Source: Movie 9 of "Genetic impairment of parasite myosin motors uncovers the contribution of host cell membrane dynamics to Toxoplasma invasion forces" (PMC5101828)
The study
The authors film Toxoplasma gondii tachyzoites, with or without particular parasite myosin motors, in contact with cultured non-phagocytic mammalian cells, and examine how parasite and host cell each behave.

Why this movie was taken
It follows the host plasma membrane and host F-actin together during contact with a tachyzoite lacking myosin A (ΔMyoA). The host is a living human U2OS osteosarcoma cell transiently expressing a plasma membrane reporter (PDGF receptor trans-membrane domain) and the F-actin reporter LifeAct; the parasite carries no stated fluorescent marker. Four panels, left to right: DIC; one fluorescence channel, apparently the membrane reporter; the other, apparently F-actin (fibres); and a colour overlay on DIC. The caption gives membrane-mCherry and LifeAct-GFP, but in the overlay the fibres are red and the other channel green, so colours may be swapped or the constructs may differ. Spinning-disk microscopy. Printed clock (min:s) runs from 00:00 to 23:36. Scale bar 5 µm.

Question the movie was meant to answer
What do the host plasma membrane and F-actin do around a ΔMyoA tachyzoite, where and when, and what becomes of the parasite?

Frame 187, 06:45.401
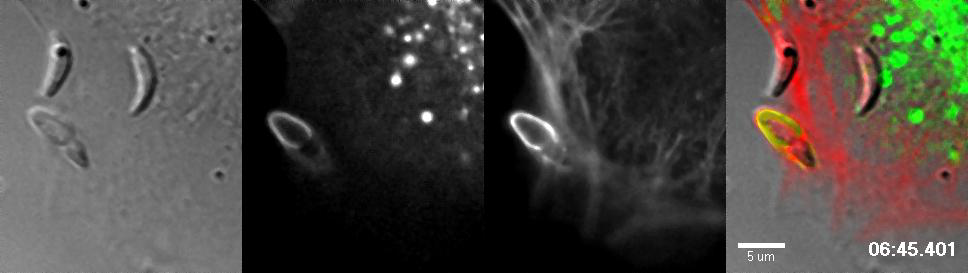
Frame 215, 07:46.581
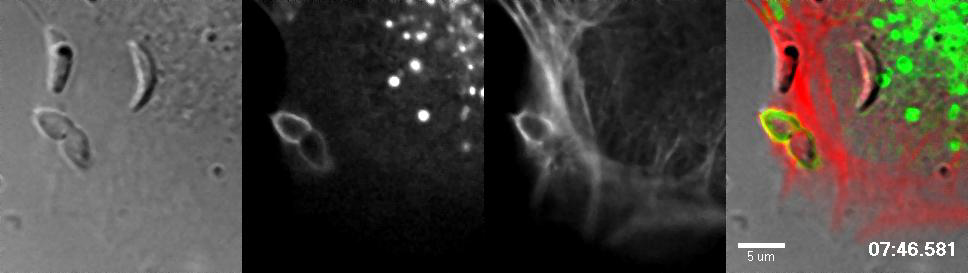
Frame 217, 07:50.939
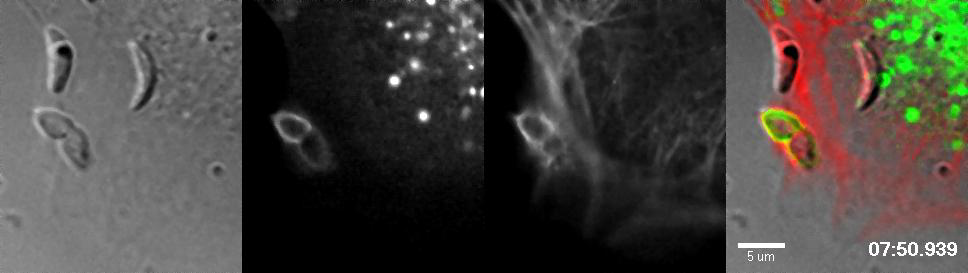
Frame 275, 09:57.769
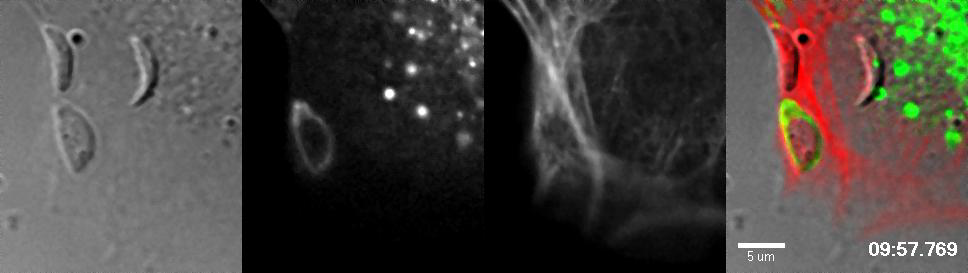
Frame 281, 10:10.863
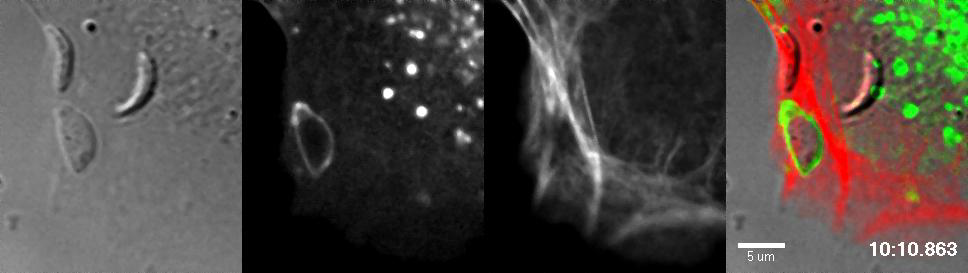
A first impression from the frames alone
The enclosed parasite flows through a constriction from an actin-rich fold into a second membrane-lined compartment. Seen: the front lobe grows and the rear lobe shrinks while the tip hardly moves, so the waist shifts rearward. The rear loop is bright in both reporters and the front outline is dim. Inference: this looks like two-step entry, with wrapping by the host first and then passage through a junction-like ring. That combination differs from simple engulfment, where no second opening is needed. Squeezing by the fold could mimic it.

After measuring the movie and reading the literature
Wrapped parasite squeezes through ring into its vacuole
In this one entry, a Toxoplasma parasite lacking its main motor is wrapped by an actin-rich host fold and squeezed through a narrow ring into a second, dimmer membrane pocket, as the source paper already reports from this same movie.

Two tests this reading needs cannot be run here: there is no junction marker and no z-stack, so the waist's identity and the separateness of the two pockets are inferred.

The observation itself is real, in one event. With each lobe outlined from the membrane reporter, the rear shrinks from 8.1 to 1.4 square micrometres and the front grows from 7.9 to 13.1 between frames 197 and 241. Their boundary moves about 2 micrometres rearward while the front tip hardly moves, and the opening stays about 1.7-2.0 micrometres wide until the rear pocket is nearly empty. A dark granule beside the waist appears in the front at about frame 227. Drift and repeated frames do not account for this. The rear membrane is 2.2-3.0 times brighter than the front and F-actin is 1.7-2.4 times brighter.

The interpretation is partly right. A small front lobe and waist are present by frames 69-121, while the fold arms are still rising; the arms close over the rear at about frames 167-177. Ring and inner pocket therefore come first, and wrapping runs alongside passage. That counts against wrapping first and passage second. Pinching from outside is less likely because the waist precedes closure and sweeps along the body, but it is not excluded.

Two of three other membrane-reporter entries of the same mutant show a front pocket and a fold-covered rear. Movie 8 has the actin contrast (2.0-2.6) but no membrane contrast (0.94-1.2). Movie 2 has the membrane contrast (about 1.5-2.3 at frames 100-150) and no actin channel. Movie 10 shows wrapping without an evident waist, so it speaks against a general rule. Movie 12 shows a travelling waist in DIC only. Motor-competent parasites in Movie 5 enter without the enclosing fold.

The source paper reports this very event. Fig. 3a marks the invagination that starts at the constriction and the actin-rich ruffles; Fig. 3b plots both; Fig. 3c draws the push through the junction. It describes the invagination as visible before the ruffles expand, matching the corrected order. RON4 rings in other fixed cells (Fig. 4a) and ROP2 on the inner invagination (Fig. 5) support it; Fig. 6 shows similar constrictions; Fig. S1 holds only drug assays.

Only the time course of lobe areas is left, and it alters nothing. Fold actin seemed to fall before passage ended, but reference fibres dimmed too and Movie 8 went the other way. The finding is sound and already published by the authors.

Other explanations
1) One compartment pinched from outside by the fold or a stress fibre: for, no z-stack, fold actin ends at the waist, and Movie 8 shows no membrane-brightness difference; against, here the waist precedes closure, membrane rims differ 2.2-3.0 fold, the rear rim curves inward at the waist, and the boundary sweeps until the rear pocket empties. 0.08. 2) Closed phagosome first, then re-invasion into a second vacuole, as cited for phagocytes: against, the front pocket grew before the loop closed. 0.02. 3) Focus, drift, display or tilt artefact: focus and display do change and tilt could alter projected areas; against, drift is small and DIC and membrane agree. 0.02.

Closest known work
PMC5101828 (source, opened): same movie, same two membranes, same waist, same conclusion; only the lobe-area time course is left as new, and it changes nothing. PMC6893294 (opened at selected passages): parasites, with myoA knockouts included in the study, constrict at the tight junction; it concerns parasite F-actin and nuclear passage, not host folds. PMC3037364 and PMC3053350 (not opened; abstracts): moving junction composition and sieving of host membrane proteins, a possible contribution to the dim front. Phagosome-then-invasion is known here only through the source paper's citations; a search did not return those papers.

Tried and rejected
DIC threshold segmentation failed, replaced by seeded watershed on the membrane channel. Early F-actin loss as a new point: reference fibres change too and Movie 8 goes the other way. General claim that the front pocket is dimmer in membrane: not upheld in Movie 8. Claim that every DeltaMyoA entry shows two pockets: not upheld in Movie 10.

